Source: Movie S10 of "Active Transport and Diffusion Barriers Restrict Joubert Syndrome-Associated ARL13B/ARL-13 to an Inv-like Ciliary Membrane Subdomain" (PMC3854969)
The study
The authors use C. elegans sensory neurons and mammalian cells to ask how the small membrane-associated GTPase ARL-13 (human ARL13B, a Joubert syndrome protein) is placed and kept in part of the cilium, testing genes for intraflagellar transport (IFT) and for the transition zone, the region at the ciliary base.

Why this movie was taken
It is part of a set of photobleaching (FRAP) experiments in living, immobilised early adult worms. ARL-13::GFP is shown in white, in phasmid (tail) cilia. Seven labelled panels, left to right: dyf-13, nphp-4, dyf-13;nphp-4, mks-5, mks-2;nphp-4, xbx-1, dyf-6. dyf-13, dyf-6 and xbx-1 are IFT-related genes (xbx-1 is an IFT-dynein gene); nphp-4, mks-5 and mks-2 are transition zone genes. There is no wild-type panel. Brackets mark the ciliary signal that was bleached with a 488 nm laser; the periciliary membrane signal was not targeted. Spinning disk microscopy, 12 frames at uneven intervals; the printed clock runs from -15 s (before bleaching) to 1200 s. Scale bar 2 µm.

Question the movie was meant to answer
After the ciliary ARL-13::GFP is bleached, does signal return to the cilium, how fast and how much, and does this differ between genotypes?

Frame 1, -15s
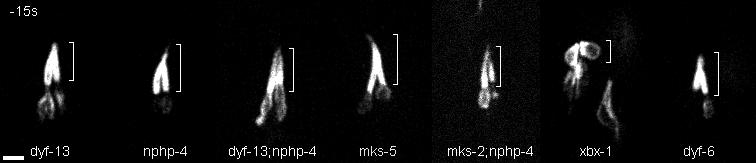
The phasmid neurons PHA and PHB each send a dendrite toward the tail tip that ends in a cilium, and the two cilia run side by side in a shared channel. IFT motors, kinesin-2 outward and dynein inward, build the cilium and move cargo along it. At its base, the transition zone links microtubules to membrane and limits exchange with the periciliary membrane of the dendrite ending. ARL-13 is held on the membrane by lipid anchoring, and in wild-type worms it is known to concentrate in the proximal (middle) segment and stay out of the transition zone.

Before bleaching, all seven mutants have ciliary ARL-13::GFP, but its confinement is incomplete. In dyf-13, bright paired cilia are separated by a dim gap, probably the transition zone, from hollow outlines of periciliary membrane. nphp-4 and dyf-6 show a similar gap, whereas dyf-13;nphp-4, mks-5 and mks-2;nphp-4 show more continuous signal across the base. Loss of the dynein component in xbx-1 leaves short, bulbous endings, with ARL-13 outlining the swollen membrane and the region below.

Bleaching only the cilium leaves the periciliary pool as a possible source, so any return will report ARL-13 entry across the base. Saturated cilia and differing backgrounds make brightness comparisons between panels unsafe.

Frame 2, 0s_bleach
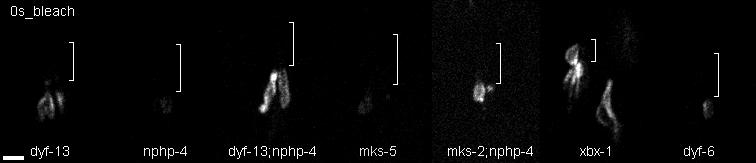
The laser has destroyed the fluorescence of ciliary ARL-13::GFP; the cilia are presumably still there and still hold the now-dark protein. Bracketed signal is nearly gone in six genotypes, while periciliary membrane below the cilia still carries ARL-13::GFP. In xbx-1 only one swollen ending went dark. Its neighbour, probably the other neuron's cilium, stays bright but loses at least two fifths of its signal, so it was partly bleached too. A separate ending nearby, perhaps of another tail neuron, keeps its brightness.

Recovery now requires visible ARL-13 to cross the ciliary base and mix with or replace the dark molecules; new synthesis probably adds little within 20 minutes. The reservoirs differ: dyf-13 and dyf-13;nphp-4 keep strong periciliary pools, but nphp-4, mks-5 and dyf-6 keep faint ones, so weak recovery there could mean a small source rather than a closed gate. The pools themselves also dimmed, by about a third in dyf-13 and dyf-6 and by two fifths to half in nphp-4 and mks-5, either from stray bleaching or from rapid exchange during the pulse; this frame cannot separate the two. No return is visible yet.

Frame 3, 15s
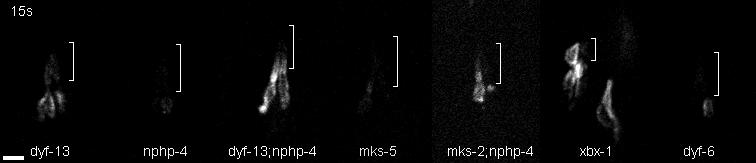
ARL-13::GFP is already re-entering the cilia within 15 seconds, so at least part of the pool is mobile. In dyf-13;nphp-4, both cilia refill as a gradient, strongest next to the periciliary membrane and fading outward. This points to entry through the base followed by spreading along the ciliary membrane, since reversal of bleaching within the cilium should not favour its base. Lateral diffusion would probably suffice over these few micrometres, but residual IFT is not excluded.

In mks-2;nphp-4, signal also extends from the base into the bleached zone. mks-5 regains a streak at the base while its small periciliary pool falls by about half, as if that pool were moving in. dyf-13 cilia reappear dimly too, strongest toward the base, so disrupting this IFT-related gene alone leaves a base that ARL-13 can cross. The bleached xbx-1 ending regains only a trace, under a tenth of its earlier brightness, and some of that may be glare from the bright bulb beside it. nphp-4 and dyf-6 show at most a trace, but their small visible reservoirs prevent calling this slower entry.

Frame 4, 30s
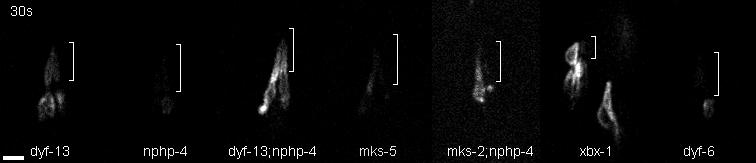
ARL-13::GFP keeps spreading from base toward tip. In dyf-13;nphp-4, the visible signal reached roughly 1.5 µm into the bleached cilia at 15 s and now reaches about 3 µm. The gradient is flattening as the distal part gains, the stretch next to the base holds, and the membrane below it dims by about a tenth, as expected if one membrane pool is being shared out. Such spreading fits lateral diffusion of a lipid-anchored protein. Anterograde IFT, typically 0.5 µm/s or faster in worms, could cover this distance within seconds, but the rate of refilling cannot by itself exclude it.

dyf-13 cilia gain by more than half along most of their length, still strongest toward the base, yet the dim gap below them persists. ARL-13 therefore probably crosses the transition zone without accumulating there, so a region that looks empty need not be sealed.

mks-5 signal nearly doubles and lengthens, and in mks-2;nphp-4 ARL-13 gains by about a quarter and reaches further toward the tip. The bleached xbx-1 ending holds only its trace, and nphp-4 and dyf-6 still show only traces beside their small reservoirs.

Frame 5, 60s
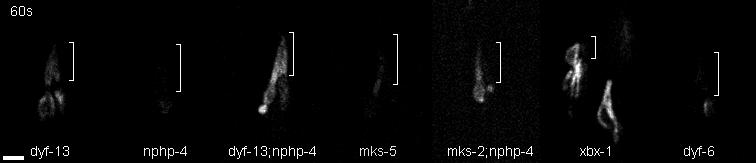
In dyf-13;nphp-4, ARL-13::GFP now occupies nearly the whole bleached zone, about 3.5 µm, and is more even from base to tip, while the membrane below the base has dimmed by about a quarter. The membrane pool is probably approaching an even mix along the cilium. Covering a few micrometres in about a minute implies an effective diffusion coefficient near 0.1 µm²/s, plausible for a membrane-anchored protein, though this is only a rough estimate.

dyf-13 cilia gain nothing over this interval, while their periciliary membrane dims by about a quarter, and the gap at the base remains. A pause in entry, imaging bleaching or a small focus change could each explain this. ARL-13 dims in mks-2;nphp-4 but keeps its tipward reach, and mks-5 keeps a weak, patchy streak. nphp-4 and dyf-6 still show only traces, while their periciliary pools also look fainter, perhaps from imaging bleaching.

The bleached xbx-1 ending gains nothing and stays dark. The bright bulb beside it fades by about a third while the separate ending brightens slightly, so focus is shifting as well.

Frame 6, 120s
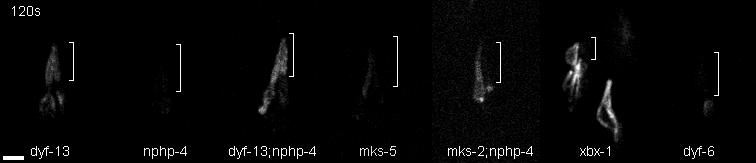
In dyf-13;nphp-4, ARL-13::GFP is now close to evenly mixed along the cilia. The distal part holds its signal while the stretch below the base, the second neuron's fainter periciliary membrane and the bright spot at the dendritic end all dim. Bleaching from imaging would lower every region, so a steady distal signal suggests that some protein is still arriving. Some of the loss could also be a focus change, since the periciliary shape has altered.

In dyf-13, the cilia brighten by about half, right out to the tip, while the periciliary membrane loses roughly a third of its signal and its clear rings. ARL-13 is therefore probably still entering in quantity across the dim gap, and the stall at 60 s was not the end of refilling, though focus may add to both changes. The mks-5 streak is longer and more continuous. In mks-2;nphp-4, ARL-13 gains in the distal part, so its gradient from base to tip is less steep.

nphp-4 and dyf-6 still show only traces beside faint pools. The bleached xbx-1 ending stays dark while the bright bulb next to it persists.

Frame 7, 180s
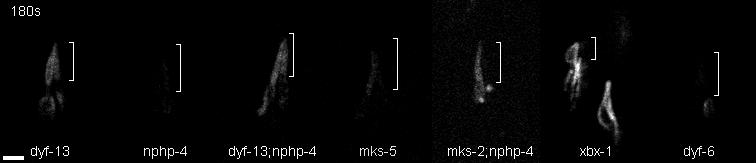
ARL-13::GFP in dyf-13;nphp-4 has probably come close to equilibrium between cilium and periciliary membrane. No base-to-tip front remains. The distal cilium holds while the proximal part dims by about a third, and the dendritic end and the membrane below the base dim more. Net entry is therefore small or masked by imaging bleaching, although the altered periciliary outline means focus contributes too.

In dyf-13, ARL-13 fills the paired cilia a little more brightly and evenly, still separated by the dim gap from the periciliary membrane. One hollow membrane ring is clear again, so its blurring at 120 s was probably focus rather than depletion of the source. Slow entry across the transition zone remains likely, but part of this gain may also be focus.

mks-5 signal now forms two faint limbs, probably both cilia, and shifts tipward without gaining overall. In mks-2;nphp-4, ARL-13 keeps spreading: the distal part gains by more than half, so one cilium is filled to near its tip and its gradient is shallower. nphp-4 and dyf-6 hold only traces, and the bleached xbx-1 ending shows no recovery.

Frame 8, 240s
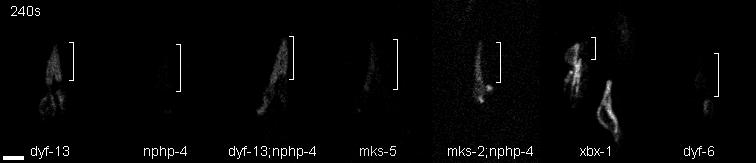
ARL-13::GFP redistribution has largely reached a plateau, with no clear new entry over this minute. In dyf-13;nphp-4, the cilium and the membrane below it dim slightly together and keep the same even profile. This fits a pool that has already mixed and is now losing fluorescence to imaging, rather than ARL-13 leaving the cilium.

dyf-13 cilia hold their recovered signal, or dim a little, and now resolve as two limbs. The periciliary membrane below is clearer again, so the source is not exhausted. If entry across the transition zone continues, it is too slow to show here, and the gain at 180 s may have been partly focus.

ARL-13 stays mildly graded in mks-2;nphp-4, mks-5 roughly holds its streak, and nphp-4 nears the detection limit in both cilium and reservoir. dyf-6 keeps only a trace. In xbx-1, the bleached ending remains dark; the bulb beside it becomes more diffuse while the separate ending stays bright, so focus drift probably adds to imaging bleaching there.

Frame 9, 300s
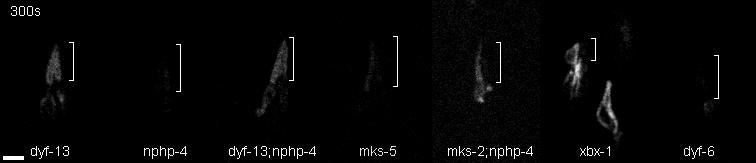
The exchangeable ARL-13::GFP stays close to its plateau, with no sharp new phase of entry. In dyf-13, the cilia keep their signal while the periciliary membrane dims and its outlines thin. That could mean slow transfer across the transition zone is offsetting imaging bleaching in the cilium, but this membrane has faded and returned before with focus, so the evidence is weak. dyf-13;nphp-4 keeps its continuous, evenly mixed cilium and base.

In nphp-4, faint patchy ARL-13 is visible again in the proximal cilium, at about its 30 s level, while the membrane below the base gains almost nothing and stays far fainter than it was then. The near-disappearance at 240 s was probably focus rather than real loss. The cilium keeping its signal as its source shrinks hints at slow entry, but the signal is too faint to be sure.

mks-5 and mks-2;nphp-4 hold their earlier patterns, and the dyf-6 reservoir fades further. In xbx-1, the bleached ending stays dark beside its bright neighbour, so even five minutes bring no clear refilling.

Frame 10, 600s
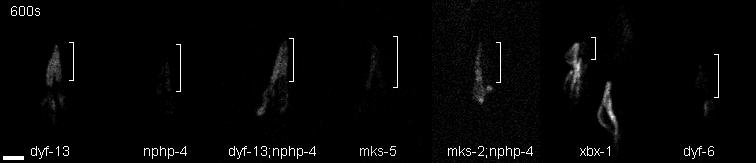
After its fast phase, ARL-13::GFP exchange has become slow at most. Five minutes have passed with only one further recorded frame, so imaging bleaching should weigh less here and slow entry should be easier to see. In nphp-4, ARL-13 is brighter by about half and now traces a faint cilium further toward the tip, with a second limb appearing, while the membrane below the base barely changes, which fits slow entry better than the patchy return at 300 s did. dyf-6 also shows weak ciliary signal, but its periciliary spot is clearer too, so focus could explain both.

dyf-13 cilia hold their signal, and the dim gap persists, while the periciliary rings lose their outline. ARL-13 therefore stays concentrated in the cilium without visibly filling the transition zone. dyf-13;nphp-4 stays evenly mixed; the second neuron's periciliary membrane reappears, so its earlier dimming was partly focus. mks-5 and mks-2;nphp-4 change little. The bleached xbx-1 ending still shows no gain, although the bulb beside it remains bright.

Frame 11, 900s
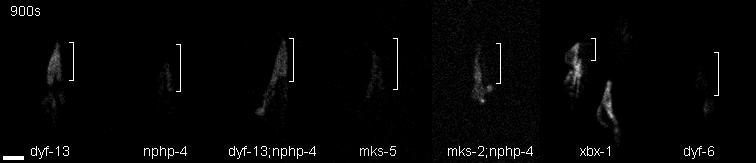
Slow ARL-13::GFP entry now stands out in nphp-4. Its ciliary signal rises by more than half over these five minutes, along the same length as at 600 s, and both limbs can be made out, while the membrane below the base falls close to background. A focus change could favour the cilium over its base, but ciliary signal has climbed at each time since 240 s, which fits gradual entry better. ARL-13 is therefore not permanently excluded when nphp-4 alone is lost.

The other cilia stay near steady state. In dyf-13, the cilia keep their recovered signal, and the dim gap still separates them from a fainter periciliary membrane; this could mean retention or balanced entry and exit. dyf-13;nphp-4 keeps its continuous cilium and base, while the second neuron's periciliary membrane fades again, most likely with focus. mks-5's second limb is clearer with a small gain at most, mks-2;nphp-4 stays graded from the base, and dyf-6 holds only traces.

In xbx-1, the bleached ending remains dark while the membranes around it dim.

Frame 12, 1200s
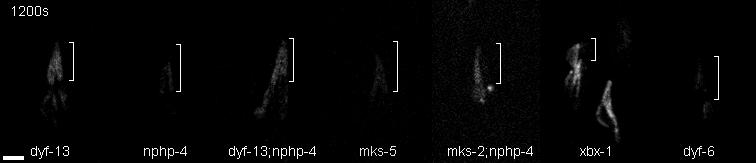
ARL-13::GFP ends the 20 minutes near steady state in most cilia. In dyf-13, the two cilia are again distinct and similarly bright overall. The periciliary outlines return below the persistent gap, so a source of protein remains.

In nphp-4, both cilia keep most of the signal that built up by 900 s and stand out as separate limbs, although the membrane below is almost undetectable. dyf-6 cilia are brighter than at any earlier time after the bleach but still faint, so one frame cannot show whether this is late entry or focus. dyf-13;nphp-4 cilia dim slightly but stay continuous with the base, and the second neuron's membrane reappears, probably with focus. mks-5 again shows two faint limbs, and mks-2;nphp-4 stays filled from the base. The bleached xbx-1 ending has regained no more than its early trace, despite bright membrane beside and below it.

Across the movie, dyf-13;nphp-4 refilled fastest and most clearly, suggesting that IFT-related and transition zone functions together limit ARL-13 exchange. Without wild type, and with unequal reservoirs, this ranking is tentative.

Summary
PHA and PHB cilia carry lipid-anchored ARL-13 on their membranes, and the transition zone at the base separates this pool from the periciliary membrane. At -15 s all seven mutants have ciliary ARL-13::GFP. At 0 s the laser darkens the bracketed cilia (one of two endings in xbx-1) but leaves periciliary pools, large in dyf-13 and dyf-13;nphp-4 and faint in nphp-4, mks-5 and dyf-6. By 15-30 s, ARL-13 in dyf-13;nphp-4 re-enters from the base and spreads tipward. It nearly fills the bleached zone by 60 s and is almost even by 120-180 s, while the source dims, as expected if one membrane pool is shared. Lateral diffusion could explain this, but residual IFT is not excluded. mks-2;nphp-4 refills early from the base and spreads to the tip by about 180 s; mks-5 regains most of its weak signal by 30 s as its small pool empties. In dyf-13, both cilia refill across a persistently dim base, with a large gain from 60 to 120 s and a plateau by about 180-300 s. nphp-4 gains slowly, mainly from 300 to 900 s. The bleached xbx-1 ending stays dark. Focus changes and imaging bleaching limit finer reading.

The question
Partly answered. ARL-13::GFP returns to the cilium, incompletely, and genotypes appear to differ. dyf-13;nphp-4 recovers fastest and most clearly (15-60 s). mks-2;nphp-4 and mks-5 also return early (15-30 s), as in the other genotypes with continuous signal across the base before bleaching. dyf-13 follows over 15-300 s; nphp-4 shows traces until 300 s and then climbs to 900 s; dyf-6 remains faint; xbx-1 regains under a tenth. Relative to the saturated pre-bleach signal, peak recovery is at most about a third in dyf-13;nphp-4, a quarter in mks-2;nphp-4 and dyf-13, and roughly a twentieth or less in mks-5, nphp-4 and dyf-6. When the authors bleached the periciliary pool as well (Movie S11), the dyf-13 cilium regained far less, so its return here probably draws on that pool; yet faint signal still returned in nphp-4 and mks-5, so small recoveries need not come from the visible pool. Faster return in dyf-13;nphp-4 than in either single mutant suggests that both functions limit exchange. However, saturation, unequal reservoirs, focus shifts and one example per genotype prevent reliable rates or fractions, and without wild type, no mutant can be called faster or slower than normal.

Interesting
1. dyf-13 cilia refill while the gap below stays dim (30-1200 s). ARL-13 may cross the transition zone quickly or be poorly retained there. The gap is clear; the mechanism is a guess. Single-molecule tracking with a transition zone marker could test it.

2. dyf-13 cilia end brighter than their periciliary membrane, whereas dyf-13;nphp-4 approaches an even distribution. ARL-13 may be concentrated by ciliary binding or the gate, rather than simply equilibrating. It is not locked in: when the periciliary pool alone was bleached (Movie S9), dyf-13 periciliary membrane regained signal while the cilium dimmed, which fits some exit. Confidence is moderate, since focus and membrane geometry matter. Bleaching half a cilium would help separate binding from barrier effects.

3. mks-2;nphp-4 shows two ciliary limbs before bleaching, but mainly one returns, above the larger basal pool; beside it a compact spot persists to 1200 s. The paired neurons may recover according to their reservoirs, or the second cilium may be out of focus. Confidence is low. Z-stacks, PHA- or PHB-specific expression and source-normalised FRAP could decide.

